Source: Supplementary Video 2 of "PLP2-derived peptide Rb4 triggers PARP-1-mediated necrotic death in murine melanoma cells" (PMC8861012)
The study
The authors test Rb4, a synthetic peptide from the N-terminus of the protein PLP2 (proteolipid protein 2), on tumour cells in culture and in mice, mainly on the murine melanoma line B16F10-Nex2.

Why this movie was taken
It is one of a set of live recordings comparing untreated cells, cells given Rb4 and cells given a scrambled version of the peptide (Scr-Rb4). The file does not name its condition; the order of the set suggests this is the Rb4 one (0.15 mM in RPMI medium). B16F10-Nex2 cells were plated on glass-bottom dishes for 5 h, the medium was replaced with the treatment, and imaging began up to 1 h after the dish was placed in the microscope incubator (37 °C, 5% CO2). Single panel, phase contrast, no fluorescent marker. One image every 20 min; the printed clock runs from 0 h 20 min to 24 h. The frames print a 10x objective, the methods say 20x. No scale bar is visible.

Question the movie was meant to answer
What do the shape, division and grouping of the cells look like over 24 h in this condition?

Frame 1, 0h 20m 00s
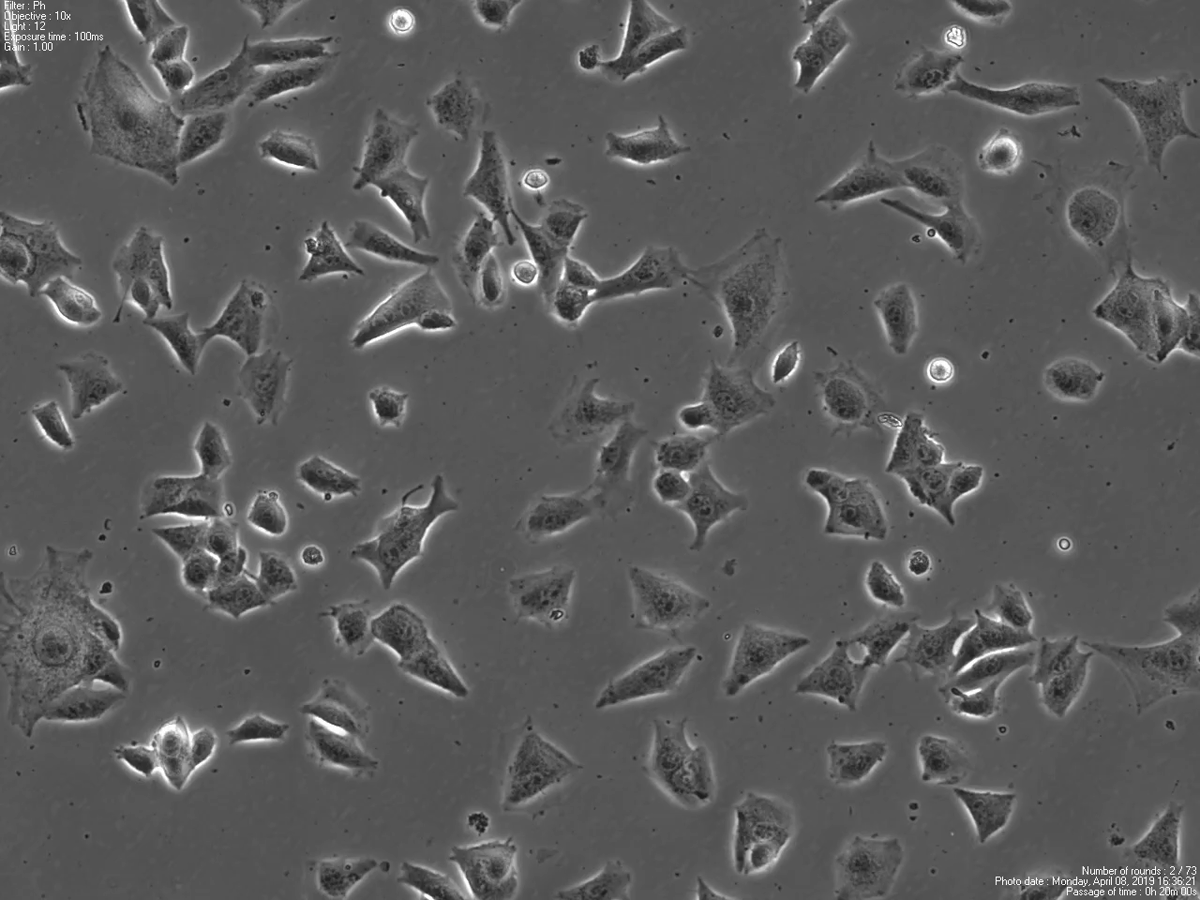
These are B16F10-Nex2 mouse melanoma cells, a tumour line that grips the dish through integrin adhesions, pushes out actin-driven lamellipodia and pulls its rear along with actomyosin. In culture such cells normally crawl, touch and part, round up for mitosis, then respread as two daughters, so over 24 h an unhindered population should become denser. The recording asks whether the treatment, probably Rb4 although the file does not say, changes that shape, division and grouping. With no marker, phase contrast reports only thickness and outline: flat cells look grey, while rounded ones gain a bright halo.

At 20 min on the clock, most cells have completed attachment and look healthy. They are flattened into polygons, triangles and spindles with drawn-out corners, which means their adhesions are bearing tension. Most stand alone or in pairs, with a few clusters of several cells, such as the compact group in the close-up, and plenty of bare substrate remains. A few very large, thinly spread cells, one with a prominent nucleus, are probably polyploid. The scattered round, bright cells could be mitotic, poorly attached or dying; one frame cannot separate these. Treatment had already begun before this image, so this is an early state rather than a true untreated baseline.

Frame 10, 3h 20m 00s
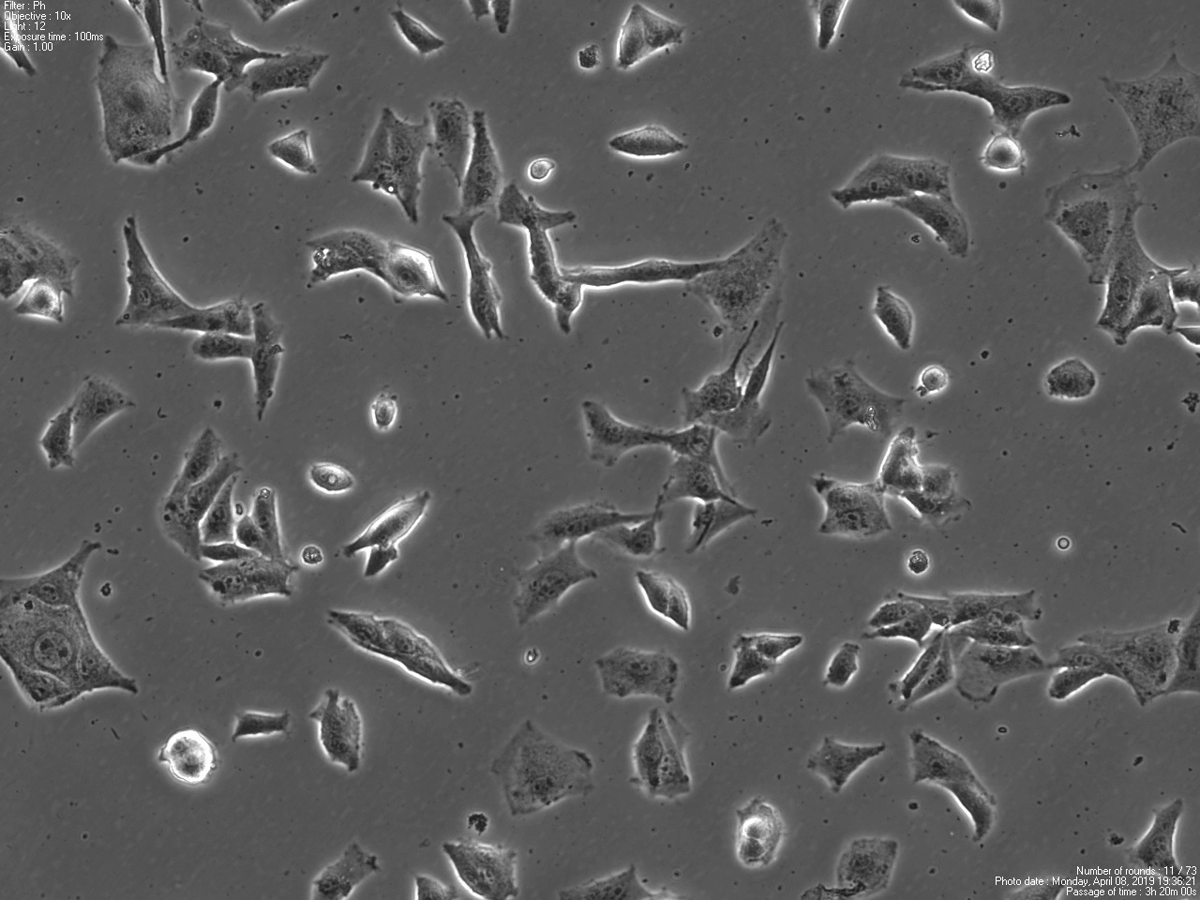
The melanoma cells are motile, dividing freely, and beginning to link up. In the centre, neighbours that stood apart extend processes, meet and stay joined as a branching chain, while the small rounded members of the earlier compact group flatten. Another cell is drawn into a thin strand between a group and a very large cell, so its adhesions and contacts probably carry tension as actomyosin pulls. Random collisions followed by slow separation could also produce such chains this early.

Division runs through to two gripping daughters. A cell in the lower-right group pinches in two at 1 h, and its halves are flat by 1 h 40 min. Between 2 h and 2 h 20 min three more divide: one below the chain, one to its lower right and one beside a large cell. All three pairs flatten within 20 to 40 min, so neither cytokinesis nor respreading is blocked yet, although the pair below the chain is already pressing back together by 3 h 20 min.

Elsewhere, a cluster of spread cells contracts into one bright, rounded mass and stays so for about 2 h. That is unlike the quick divisions; tight aggregation, stalled mitosis or dying cells could explain it. In the two companion recordings of the set the cells roughly double the area they cover by now, while here it stays near 28%, the first hint that spreading is limited.

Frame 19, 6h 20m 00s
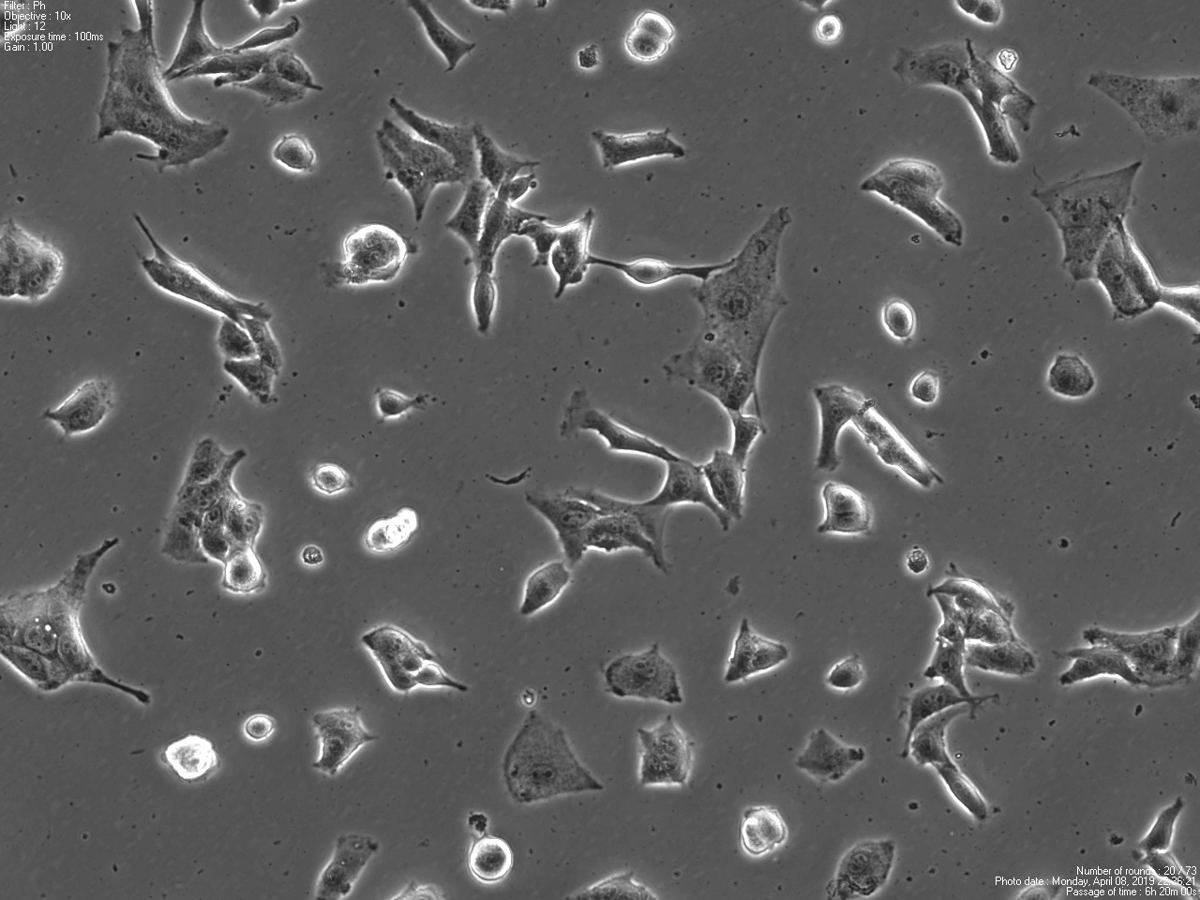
The melanoma cells are sorting into two states: some knit into longer chains, while others pull in their edges and round up. The large spread cell joins the chain below it, and the strand cell on its other side becomes a thin tether around a bulging body, as expected if contacts hold while actomyosin pulls. Linking is not one-way, though. One cluster gains a cell trail below it but parts from its neighbours to the side, so cells still exchange partners.

A flat pair left of the chain becomes bright and lobed by 4 h 20 min, then draws into one compact mass by 5 h 40 min. A nearby spindle-shaped pair shortens over about two hours into a bright, lobed body. Compaction by contractility, mitosis or blebbing death could explain these.

Division continues, and daughters still grip the dish. At 4 h a cell in the left-hand chain pinches in two, and so does one in a small flat group below the centre; both pairs have flattened by about 5 h. A flat cell at the lower right corner divides at 6 h. The two-lobed body near the upper edge is something else: two flat neighbours drew in together by about 5 h, so its lobes are probably two whole cells. A mass already bright at 3 h 20 min remains so, which makes ordinary mitosis unlikely there.

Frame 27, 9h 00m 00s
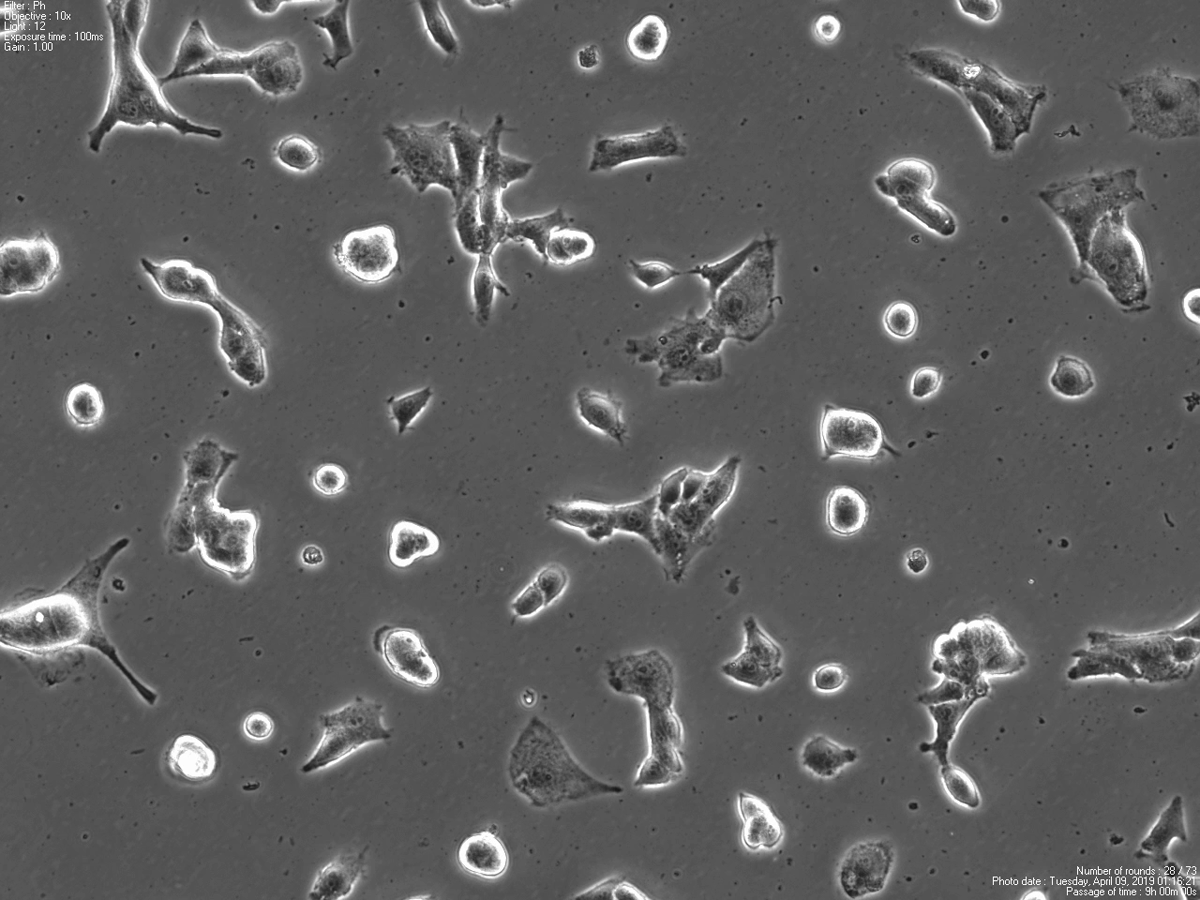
The melanoma population is shifting from building chains to pulling in: adhesion to the dish appears to be losing to actomyosin tension. The central network breaks up, and one break follows a division. The tether's bulging body pinches in two at 6 h 40 min; one daughter flattens against the large cell by 7 h 40 min, while the other holds the tether until it lets go of the upper group by 8 h. The large cell parts from the chain below by about 7 h and now narrows to a neck between two lobes, so it may really be two cells. The lower chain shortens into a tight cluster.

Where contacts hold, groups gather into thick, bright masses. The V-shaped group beside the centre collapses between 7 h 40 min and 9 h, leaving a thin retraction process, and the lower-right cluster becomes lobed after 8 h. Tight cell-cell adhesion or weakened substrate grip could explain this; blebbing death remains possible. A flat cell below the centre still makes a new contact, joining the small group beneath it into a column by 7 h 40 min.

Division persists. The trailing cell of the lower chain divides at 6 h 40 min as it comes free, but its daughters stay together as a pair through 9 h instead of parting. A cell within the central cluster rounds by 8 h 40 min and is split in two by 9 h.

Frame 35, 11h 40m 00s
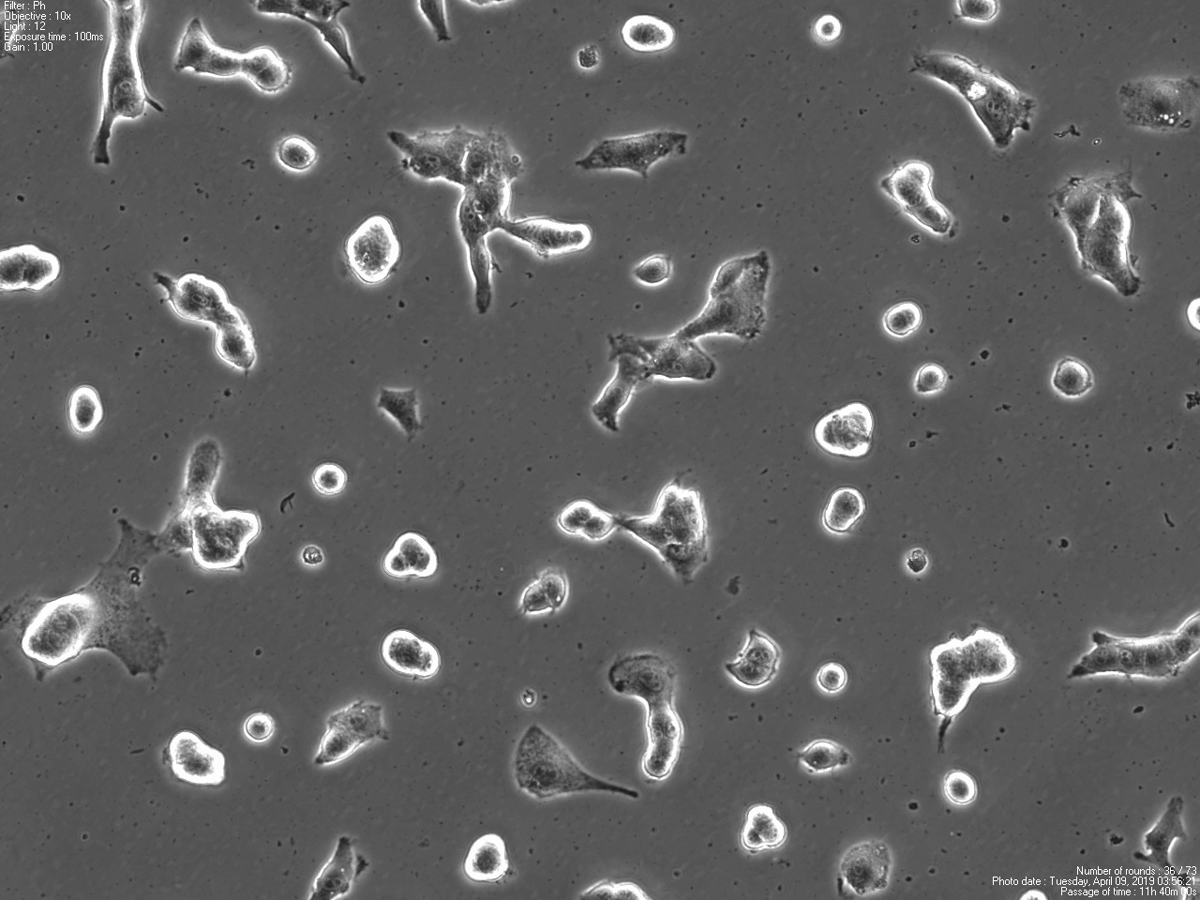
The melanoma cells are still dividing, but the daughters no longer grip the dish afterwards. A small oval at the right and a rounded mass at lower left pinch in two at 9 h 40 min, the long-rounded body right of the central cluster at about 10 h 40 min, and a rounded cell near the left side at 11 h 20 min. Each then draws back into a compact, bright body within an hour. Either the daughters stick to each other instead of respreading, or the furrows regress; without a nuclear marker I cannot tell in cells this thick. Earlier daughters flattened within 40 min, so respreading is the step that has changed.

Compaction continues where groups hold: the central cluster loses its visible cell borders and thickens, while its side arm becomes two rounded lobes on a thin neck. The lower-right cluster smooths and its trailing cell separates and rounds, consistent with contractility outweighing substrate adhesion.

Spreading is not abolished. The large left-edge cell replaces its long processes with a broad thin lamella that reaches the neighbouring group, and a lone cell joins the central pair.

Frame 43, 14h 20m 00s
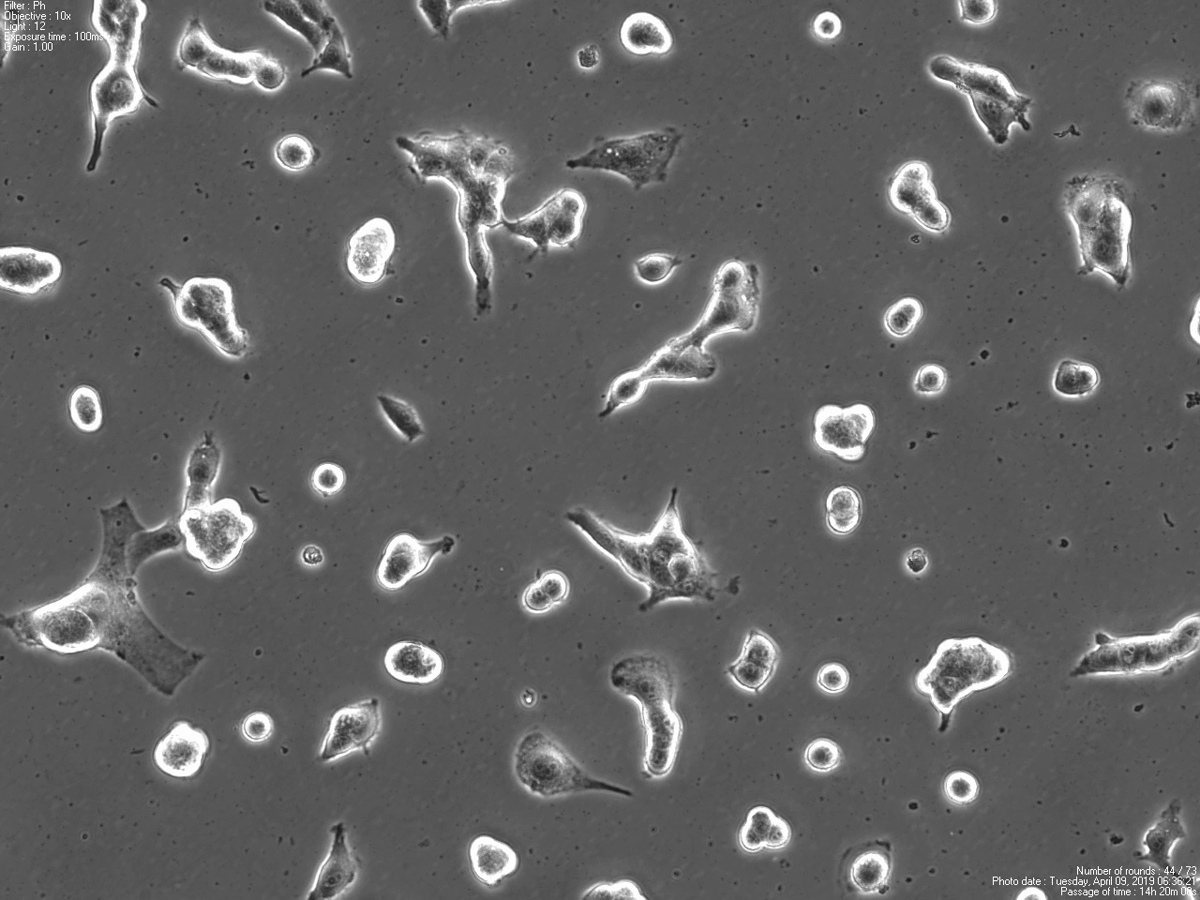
Compaction turns out to be reversible: some of the rounded melanoma cells rebuild adhesions and spread again, so they were alive and able to contract. The two-lobed body tethered to the central cluster stretches into a spindle by 12 h 40 min. The cluster itself flattens into a star with drawn-out corners, probably through new actin protrusions gripping the dish. A three-lobed clump to its left grows a process from about 13 h. This weakens my suggestion that compaction there meant blebbing death.

Elsewhere tension still wins. The chain above the centre loses its lamellae and becomes a narrow string, a lone polygonal cell thins to a spindle, and a lens-shaped cell at lower right rounds by 13 h and stays round. The large left-edge cell does both, pulling its broad lamella into separate arms while its bright body flattens.

Most isolated round cells barely move or respread. One near the right edge shows a cleft at 12 h 40 min and is two lobes by 13 h, which stay pressed together with a clear boundary between them: this cell divides, but its daughters neither part nor spread. I see no division in this interval followed by two spreading daughters. Other persistent two-lobed bodies could be adherent daughters or stalled cytokinesis.

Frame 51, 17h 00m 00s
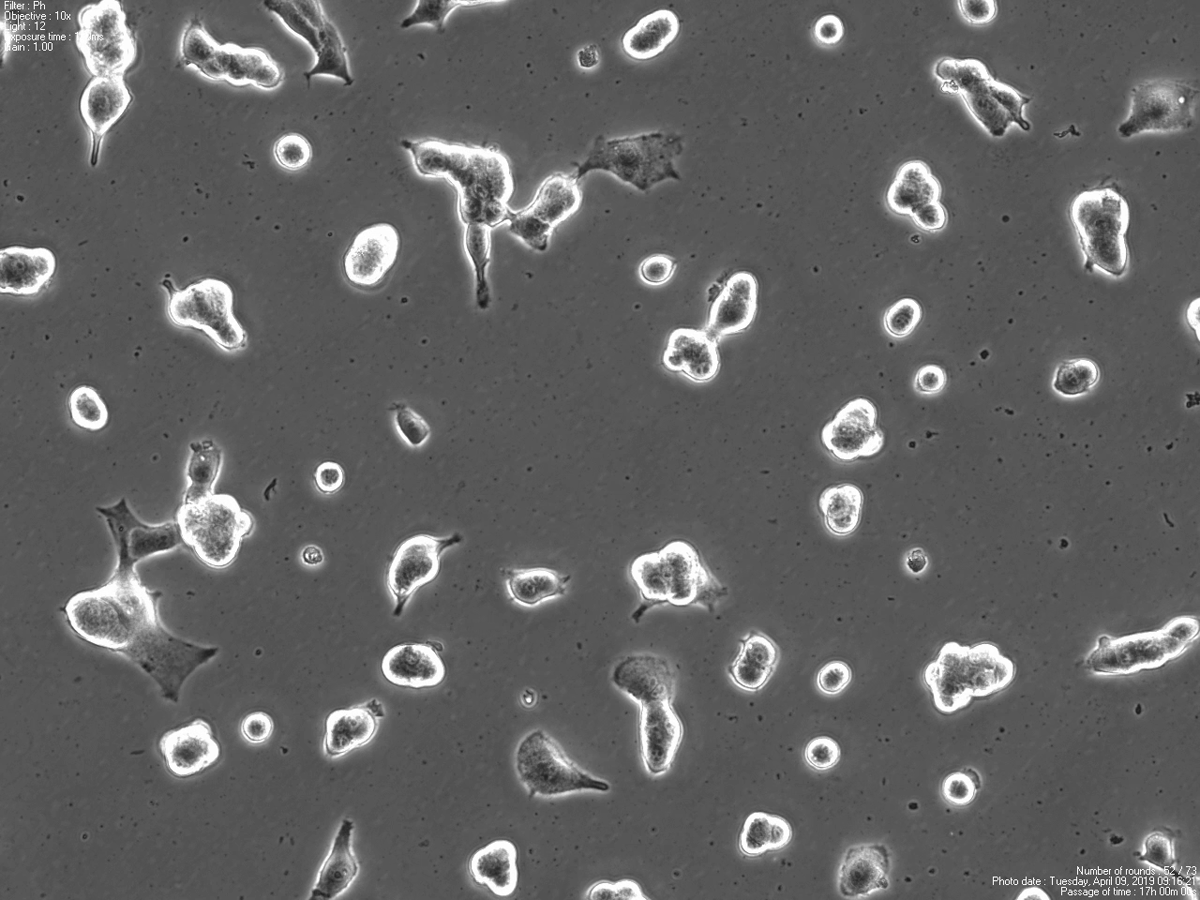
Contractility regains the upper hand over adhesion, and the respreading I described proves temporary in the central cluster. This melanoma group bulges on one side by 15h 20m, keeps its long arm until 16h 20m, then loses it by 16h 40m and ends as a bright, lobed mass with a remnant of lamella. The stepwise collapse suggests that the arm's adhesions hold against rising tension, then release. The large left-edge cell rounds its body between 16h and 16h 40m.

Division starts but is not always finished. The large flat teardrop cell below the cluster loses its visible nucleus at 14h 40m, is cut in two by a furrow at 15h without rounding up, and is a single flat cell again by 16h 40m. A flat cell near the right edge repeats this faster: nucleus gone at 16h, furrowed at 16h 20m, undivided at 16h 40m. Furrow regression fits both and would leave two nuclei in one cell. In other cells, integrin adhesion is normally needed for the final cut, and its failure can give binucleate cells (PMC6702736); whether weak grip is the cause here is a guess. The tip cell of the chain to the cluster's upper right also splits at 15h as its anchor gives way, leaving a retraction strand, and the daughters stay packed in the balled-up chain.

Other cells still rebuild their grip. The two-lobed body left of the cluster extends a process by 15h 20m and flattens, so persistent lobing there was not death. A rounded cell near the bottom respreads, and the upper group touches the neighbouring polygonal cell.

